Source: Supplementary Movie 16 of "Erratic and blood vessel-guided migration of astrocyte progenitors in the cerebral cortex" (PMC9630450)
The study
The authors label cells arising from the ventricular zone of the embryonic mouse cerebral cortex, film them in brain slices and living embryos, and test which molecules affect how astrocyte progenitors move.

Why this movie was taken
It tests the chemokine receptor Cxcr7 in slice culture. Flt1-DsRed mouse embryos were electroporated in utero at E16 with a CRISPR/Cas9 vector plus a transposon EGFP vector; 250 µm coronal slices were filmed by confocal microscopy two days later. Left panel: control vector. Right panel: Cxcr7 CR#1, a vector targeting Cxcr7. Green: EGFP in transfected cells; its promoter is non-selective, so green alone does not prove cell type. Magenta: DsRed in vascular endothelial cells (blood vessels). White circles are not explained; they probably mark tracked cells. Slice movies were generally made by merging about 10 focal planes (about 50 µm). The clock (h:min) runs from 00:00 to 19:45 over 80 frames, so about 15 min per frame. No scale bar is visible.

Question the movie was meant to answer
Does targeting Cxcr7 make any difference to how the green cells behave in relation to blood vessels, compared with control?

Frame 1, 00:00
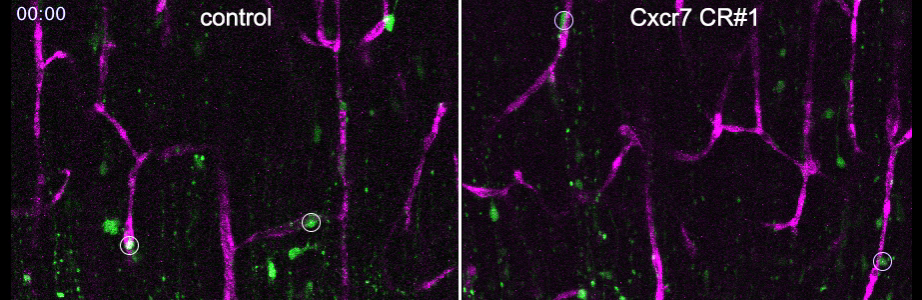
Cells born in the ventricular zone are migrating through the late-embryonic cortex, among radial glial fibres and a growing vascular network. Flt1-DsRed marks the endothelium: long, nearly parallel trunks, probably vessels penetrating along the radial axis, joined by oblique branches. EGFP marks descendants of progenitors electroporated at E16, when neuron production is giving way to gliogenesis, so they may be late-born neurons or astrocyte progenitors. Neurons typically climb radial fibres with a leading process, whereas a glial progenitor may also use vessels as a track.

Cxcr7 binds the chemokine Cxcl12. In migrating interneurons it clears ligand and keeps Cxcr4 responsive; vessels and meninges are possible Cxcl12 sources here. The test is whether targeting Cxcr7 alters vessel-associated movement, though EGFP does not prove that a given cell was edited.

At the start, both slices have intact vessels and scattered EGFP cells. All four circled cells, two per condition, lie on or beside endothelium, so the tracked cells begin in similar positions, although overlap in a merged stack does not prove contact. Other cells lie clear of vessels. In the Cxcr7-targeted slice, one compact soma extends a thin process parallel to the trunks, probably a radially migrating neuron. Motility cannot yet be judged.

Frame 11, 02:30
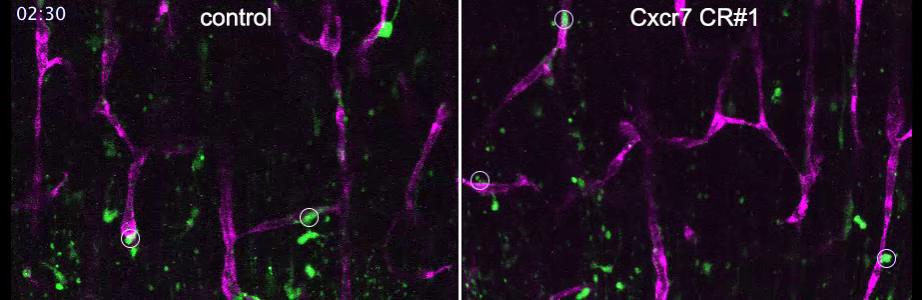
Tracked vessel-associated cells stay put in both conditions over these 2.5 hours. The two tracked control cells and the two original Cxcr7-targeted cells keep to the same endothelial stretches, with small shifts no larger than those of the vessels themselves. Migrating progenitors and neurons commonly alternate pauses with bursts, so this says nothing yet about Cxcr7. A third targeted cell is now circled on a short vessel branch, probably newly included in tracking; its arrival is not resolved.

An untracked targeted cell, by contrast, appears to let go of endothelium. It lies against the outer trunk until about 01:00, points away from the wall at 01:30 and by 02:15 is a compact, two-lobed body in the tissue between vessels. It has probably released its adhesions and pulled its rear in; two lobes alone do not show division. In the control, cells below the oblique branch also change shape and position. The presumed neuron's soma edges toward its process, consistent with slow radial advance.

Between 02:15 and 02:30 the targeted slice's vessel junction changes shape while the presumed neuron's soma dims, which suggests a tissue or focal shift rather than vessel remodelling.

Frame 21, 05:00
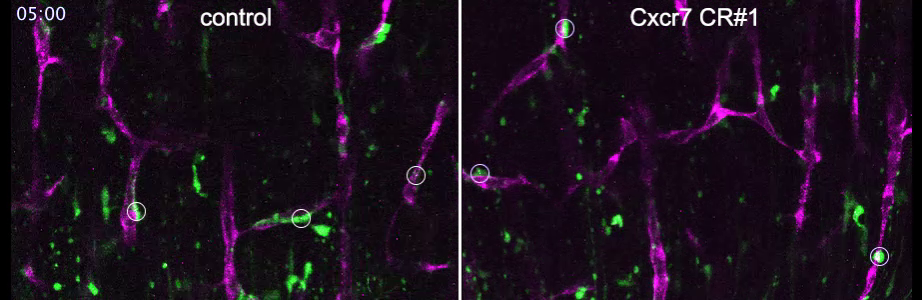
Control cells now engage the vessels, and the largest advance of this interval is theirs. The control cell at the end of the vertical vessel changes from a rounded soma into a thin form pressed along the endothelium. It moves quickly toward the branch point by 03:00, then more slowly, with a process still reaching ahead at 05:00: about one and a half cell diameters in all. This suggests adhesion and protrusion along the vessel wall. The cell on the oblique branch also stretches along it toward the lower trunk and shifts about half a diameter that way.

A neighbouring control cell points a process sideways at the same vertical vessel at 03:00, and its soma closes in until it abuts the wall by about 04:15. It is no longer distinct at 05:00, so it may have flattened onto the vessel or left the focal planes. Attraction by endothelial Cxcl12 is possible but untested here. A third control cell, faint, is now circled on another, isolated vessel.

One tracked Cxcr7-targeted cell, on the upper trunk, slides about half a diameter down toward its branch point, no less than the oblique-branch control cell moves; the others hold position. Targeted cells off the vessels still change shape. With so few cells, the contrast is only suggestive.

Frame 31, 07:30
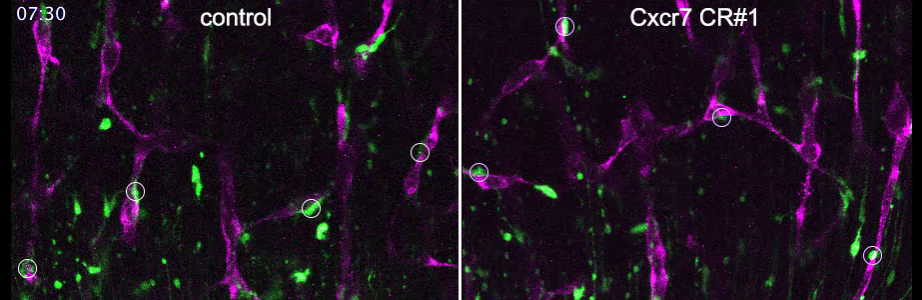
Two control cells keep climbing their vessels, while the tracked Cxcr7-targeted cells barely move, including one newly circled at the junction from 06:15. The vertical-vessel control cell advances mainly before 06:15, then pauses; the faint one on the isolated vessel climbs more than one cell diameter in the same direction. The oblique-branch cell reverses: it withdraws its extension, rounds by 07:00, then elongates again, without visible division so far. Movement along endothelium is therefore intermittent and can reverse, probably reflecting cycles of protrusion and adhesion.

Vessel engagement nevertheless appears in the targeted slice too. An EGFP cell beside the vessel junction extends a process until it meets a thin endothelial strand from that junction, and by 07:30 EGFP lies along the strand. The strand may be a sprout or a fine branch entering focus. Another targeted cell moves up to a short vessel branch after 06:45. The bright cell that had left the outer trunk instead unfolds into a spindle and moves parallel to the trunks; what looks like its long trailing process at least partly overlaps a separate faint cell. Its motility is intact. Any of these cells may be unedited, so recruitment looks similar in both slices while progress along vessels differs.

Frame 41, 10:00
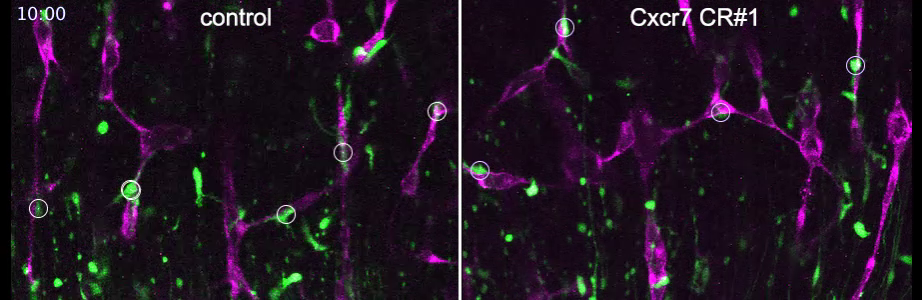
A vessel-associated control cell appears to divide on the endothelium, and its daughters leave in opposite directions. The oblique-branch cell elongates, resolves into two bodies by 08:00 and is tracked as two cells from 08:15. One daughter edges toward the lower trunk; the fainter one crosses onto the vertical vessel by about 09:15 and keeps climbing, nearly four cell diameters by 10:00. The rounding near 07:00, which I read as part of reversal, was therefore probably mitotic. Division argues for a progenitor rather than a neuron, probably glial, and shows that proliferation and vessel-guided spread can be coupled.

Two other control cells advance two to four diameters along their vessels in the same direction, one steadily, the other mainly in a burst between 08:45 and 09:15. The cell below the branch point instead becomes rounder and stays put.

Tracked Cxcr7-targeted cells hardly travel, including one newly tracked from 08:15. One of the first two loses its wall: it bulges sideways from 08:15, lies clear of the outer trunk at 09:00 and is no longer tracked by 09:15. The bright untracked spindle beside it turns back, its process now below its soma. The contrast strengthens, suggesting weaker progress along vessels and, in at least one cell, lost attachment, though few cells are followed and editing is unconfirmed.

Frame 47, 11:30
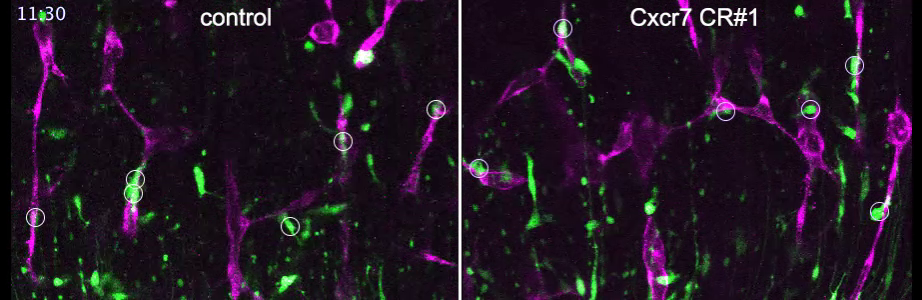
A Cxcr7-targeted cell now reaches a vessel from the surrounding tissue, so recruitment is not abolished, at least in this cell, whose editing is unconfirmed. Its rounded soma sends a thin process toward the wall by 10:30, elongates along that line and crosses the gap by 11:15; at 11:30 EGFP spreads along the endothelium. The process probably adheres and actomyosin moves the soma after it. Another newly tracked targeted cell shifts to a nearby vessel by 10:45, then stops. The established vessel-associated ones barely travel.

In the control, the rounded cell below the branch point resolves into two bodies from 11:15, aligned with the vessel, so its pause was probably mitotic. This would be a second division beside endothelium. The lower daughter of the first drifts off its oblique branch, so contact is reversible; its sister climbs briefly, then pauses at 10:30. With control progress also slow here, the contrast weakens.

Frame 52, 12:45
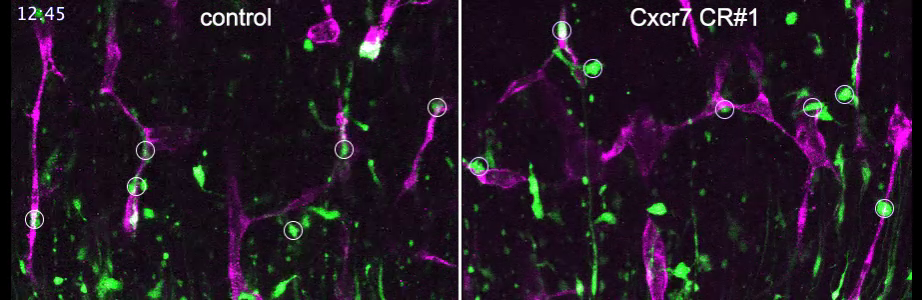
Several Cxcr7-targeted cells now loosen their hold on vessels, while the control pair separates along its vessel. In the targeted slice, a tracked cell slides nearly two cell diameters along a vertical trunk, rounds up by 12:15 and sits clear of the wall by 12:30. A newly tracked cell on a small side vessel below the upper trunk also rounds and edges away. The recently arrived cell retracts its extension along the endothelium and becomes round, though still overlapping the vessel; rounding could precede mitosis. With another targeted cell already lost from its wall near 09:00, adhesion may be less stable, possibly through poorer integrin activation, which is untested here. The swollen part of the outer trunk also loses its open, lumen-like outline at 12:45, so the endothelium itself is changing.

Motility persists: an untracked targeted cell extends a process from beside the vertical trunk, then its soma follows rapidly between 12:00 and 12:45 to the neighbouring vessel.

In the control, the upper body climbs close to the branch point while its partner stays nearly still, supporting division. Other tracked control cells barely move, and a control daughter also left its vessel earlier, so detachment is not unique to targeting.

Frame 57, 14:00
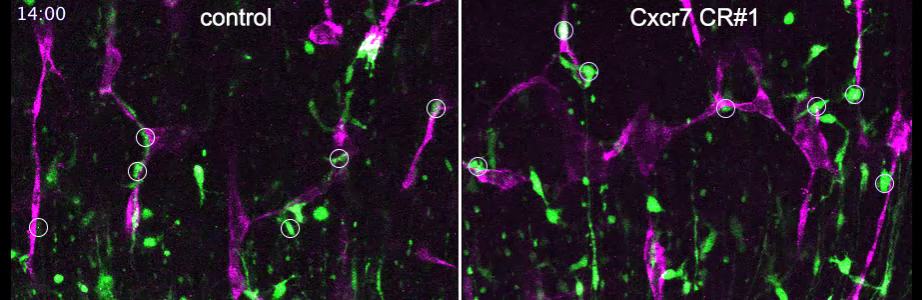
Detachment in the Cxcr7-targeted slice proves partly reversible. The cell that had rounded beside the vertical trunk returns to its wall by 13:15, then slides back down and rounds again from 13:30, now overlapping a smaller, untracked body that was already just below it. The recently arrived cell shows no division: it pushes a lobe along the vessel at 13:00, elongates and climbs as one body for about one and a half cell diameters. Most of that movement comes before 13:30, and it ends slightly to one side of the endothelium. A cell in this slice, edited or not, can therefore advance along a vessel. Its tracked neighbours still barely travel. Nearby, untracked targeted cells extend long, branched processes past the vessel junction, so protrusion is intact.

The control slice also recruits a cell from the tissue. An untracked cell below the oblique branch sends a process to its wall at 13:45 and spreads against the endothelium by 14:00, much as the targeted cell did at the outer trunk around 11:15.

Both cells of the probable control division climb, the lower one following its sister. Other tracked control cells do not: the first division's upper daughter slips back slightly, and the cell on the outermost trunk fades and drifts back. The contrast between conditions is modest here.

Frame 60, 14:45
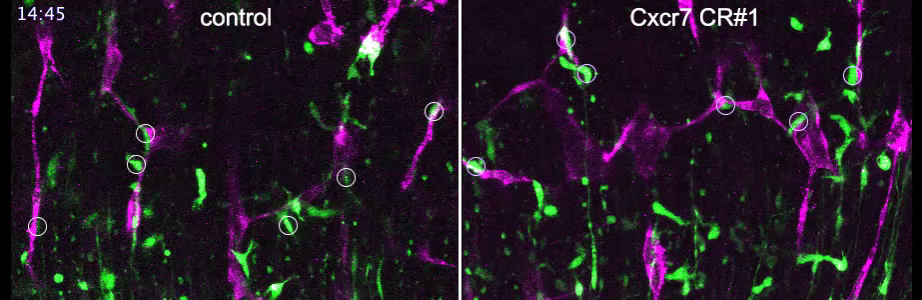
Tracked Cxcr7-targeted cells are now at least as mobile as the tracked controls. One at the vessel junction pushes a process across the top of the dilated vessel, reaches the connecting strand by 14:30 and draws its soma to the opposite side, fastest after 14:15. This protrude-then-translocate sequence suggests that vessel-guided movement is possible in this slice, though the cell may be unedited.

On the vertical trunk, another targeted cell stays round at 14:00, extends along the wall at 14:15 and by 14:30 has moved up as an elongated body, leaving a second body below. A separate small body lay just beneath it before the two overlapped, so they have more probably come apart than divided.

The recently arrived cell is still beside the outer trunk at 14:30, then rounds, lies clear of the wall at 14:45 and is no longer tracked. Its stay near this vessel lasts about 3.5 hours.

In the control, the lower sister also pulls sideways off its vessel by 14:45, while the upper one holds the branch point. The first division's upper daughter slips further back as it fades. Cells in both slices are losing endothelium, so the contrast disappears over this interval.

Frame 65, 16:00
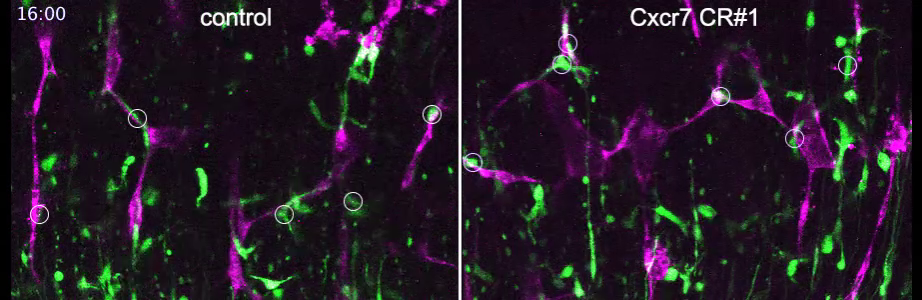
The endothelium of one targeted trunk breaks up, so cells can lose a vessel because the vessel itself fails. DsRed along the upper vertical trunk goes from continuous at 14:30 to a row of beads by 15:30–16:00, perhaps endothelial degeneration without blood flow. The tracked cell there ends beside the fragments. In the control, a lumen-like endothelial loop likewise collapses between 14:45 and 15:15.

Other Cxcr7-targeted cells still use endothelium. On the small side vessel, a tracked cell shifts back against the upper trunk by 15:15, though it overlaps an untracked one, then reaches along the oblique branch. The junction cell, now across the dilated vessel, sends an extension down its wall by 15:30, and its main mass follows at 16:00. The cell at the other end of the connecting strand stays put.

In the control, the lower sister of the probable second division is clear of its trunk when tracking ends after 15:15. The upper sister stays at the branch point; from 15:30 tracking marks a second EGFP body, present earlier on the oblique vessel beyond, so no turn by the sister is established. The first division's upper daughter slips off its vessel, while the lower one is drawn back toward its oblique branch by 16:00. Sisters can therefore differ in how they hold a vessel.

Below, an untracked targeted cell near a vessel tip resolves into two bodies by 15:00, one of which later climbs; division or separation is possible.

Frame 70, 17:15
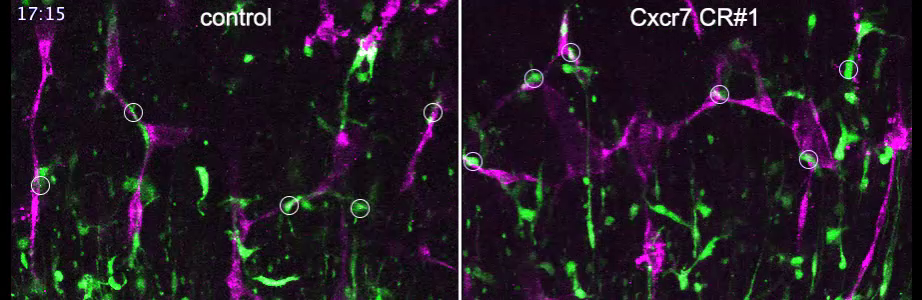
Two tracked Cxcr7-targeted cells now travel along endothelium, so vessel-guided movement clearly occurs in this slice, although either cell may be unedited. The cell that had been reaching along the oblique branch moves down it in a burst between 16:15 and 16:30, then slows. Its neighbour on the upper trunk slips slightly toward the spot it left. The junction cell follows its extension down the dilated vessel's wall, nearing the lower end by 17:15. The other targeted cells hold position, one of them beside a trunk whose DsRed is now only scattered beads.

In the control, the faint cell on the outermost trunk stays put until 16:45, then climbs quickly, nearly two cell diameters. The cell tracked beyond the branch point only creeps. The first division's lower daughter appears to be back on its oblique branch at 16:15, though an untracked cell spread there makes its identity uncertain; its sister stays off the endothelium. Progress along vessels is similar in the two slices here.

Untracked targeted cells also remain motile. A compact one extends a process after 16:30 and becomes a spindle; a presumed neuron retracts its rear as its soma advances along a long process, probably by actomyosin contraction. Another, bent cell resolves into two small rounded bodies by 16:45, perhaps by division.

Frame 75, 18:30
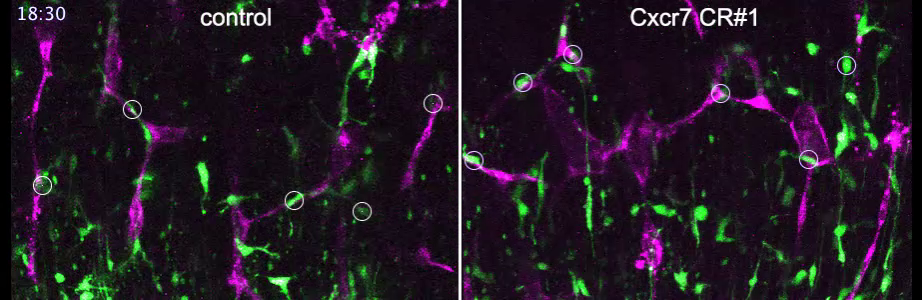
Vessel-associated cells in both conditions mostly pause or shuffle locally, so contact with endothelium continues without sustained travel. In the Cxcr7-targeted slice, the junction cell slides around the lower end of the dilated vessel until 17:45 and becomes compact near the branch below by 18:00. By 18:30 it has stretched back toward the wall it came from, now touching or overlapping a neighbour. It is probably forming and releasing adhesions while sampling directions, though its editing remains unconfirmed. The oblique-branch cell advances slightly until 17:45, then stops.

Nearby, the rounded cell that left the outer trunk at 14:45, and has stayed beside it since, gives way to two bodies between 17:30 and 18:00; the lower one elongates along that trunk, so EGFP regains the vessel. Division is possible, as is separation of overlapping cells.

In the control, the cell tracked as the first division's lower daughter lies along its vessel and creeps upward. Its sister fades away from endothelium, perhaps leaving the focal planes, and the others hold position. Neither condition shows a clear advantage here.

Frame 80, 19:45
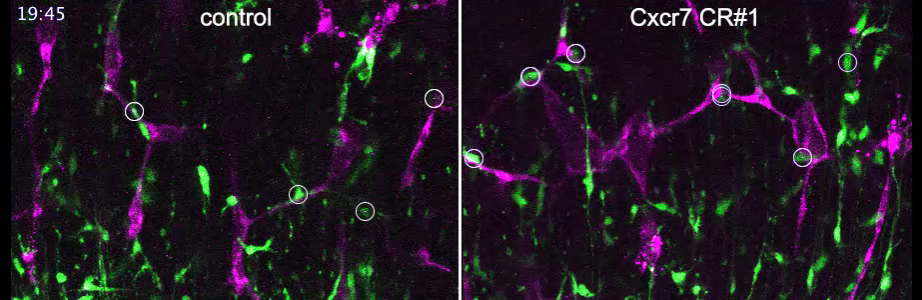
Tracked cells end the movie mostly holding or shuffling on endothelium in both conditions. In the Cxcr7-targeted slice, the junction cell drops its stretched link to the neighbour by 18:45, shifts up the dilated vessel's wall at 19:00 and returns by 19:15, so it keeps attachment while reversing direction. The oblique-branch cell also slips back toward the upper trunk at 19:30. In the control, the first division's lower daughter shortens while barely advancing, and the outermost cell is no longer tracked from 19:15.

Untracked targeted cells remain active, and one is recruited: a cell between the vessels stretches a process toward the outer trunk until 19:00, and its body lies against that wall from 19:15. A presumed neuron it had overlapped draws its soma toward a long leading process, probably by nucleokinesis. Another, faint cell stretches to the thin branch below the dilated vessel.

Overall, targeting Cxcr7 abolishes neither motility nor vessel contact in this slice. Measured against their own vessels, however, four of six tracked control cells move about four to six cell diameters from their starting points, whereas six of eight targeted cells stay within about two. The four control cells also first climb the same way; the targeted ones share no direction. Few cells and unconfirmed editing leave this as support for a partial effect.

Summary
Cells born in the ventricular zone migrate through late-embryonic cortex by protruding, adhering and pulling the soma forward, some along radial paths and some along endothelium. EGFP alone cannot separate neurons from glial progenitors. At 00:00, tracked cells in both slices lie on or beside vessels. By 05:00, a control cell has flattened and advanced along its vessel, while tracked Cxcr7-targeted cells move little. By 10:00, four control cells have climbed their vessels; one targeted cell has lost its wall.

Two tracked control cells probably divide on endothelium (07:30–08:15 and 11:15–12:45). One sister of the second pair reaches the branch point by 13:30 and the other leaves its vessel around 14:45; a daughter of the first also loses its vessel. Cells are recruited from the tissue in the control (04:15, 14:00) and in the targeted slice (11:15, 19:15). Several targeted cells loosen their hold around 12:30, and one leaves at 14:45; two travel along endothelium between 14:15 and 17:45. From 18:30, tracked cells in both slices mostly pause or shuffle. Untracked targeted cells keep migrating and extending processes throughout.

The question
The movie supports a partial difference: less progress along vessels after targeting. Measured against the local vessel, four of six tracked control cells get about four to six cell diameters from their starting points, all first climbing the same way. Six of eight targeted cells stay within about two; those on the short side branch and the connecting strand stay within one. The two targeted cells that travel about four diameters do so late and in different directions.

Against a strong effect, targeted cells reach endothelium (11:15), move along it (16:15–17:15) and mostly remain near it at 19:45. Controls also pause, reverse and detach. Few cells, different tracking durations, one slice each and unconfirmed editing prevent a firm conclusion. The paper's companion culture movie (Supplementary Movie 15) points the same way: by a rough count, 56–86% of labelled control objects touch the cords, which are probably endothelial, against 4–22% with the same targeting vector, in one field each.

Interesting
1. Cells probably divide on endothelium, and sisters then behave differently. Vessels might serve as a proliferative niche as well as a track, with adhesion inherited unequally. I am moderately confident of the control divisions; splits in the targeted slice could be overlapping cells coming apart. Nuclear and mitotic reporters, thinner optical sections and lineage tracking could test this.

2. Endothelium changes shape in both slices: thin trunks at 00:00 show wider, lumen-like outlines by 07:30. A control loop collapses at 14:45–15:15, and DsRed along a targeted trunk breaks into beads from 15:15. Loss of blood flow may cause remodelling or degeneration, which could confound late migration, because a cell beside a failing vessel loses its track. Confidence is high for the fragmentation, low for its cause. Death markers, lumen labelling and comparison with living embryos would help.

3. Vessel attachment is reversible: cells leave, return or reverse direction in both conditions. One bright targeted cell leaves the outer trunk by 02:15, wanders and reverses in the tissue, probably returns at 11:15 and leaves again at 14:45. Cells may sample local adhesive or chemokine cues. I am fairly sure of the reversals, less sure of true contact. Three-dimensional membrane imaging, with integrin or Cxcl12–Cxcr4 perturbation and an editing reporter, could test this.

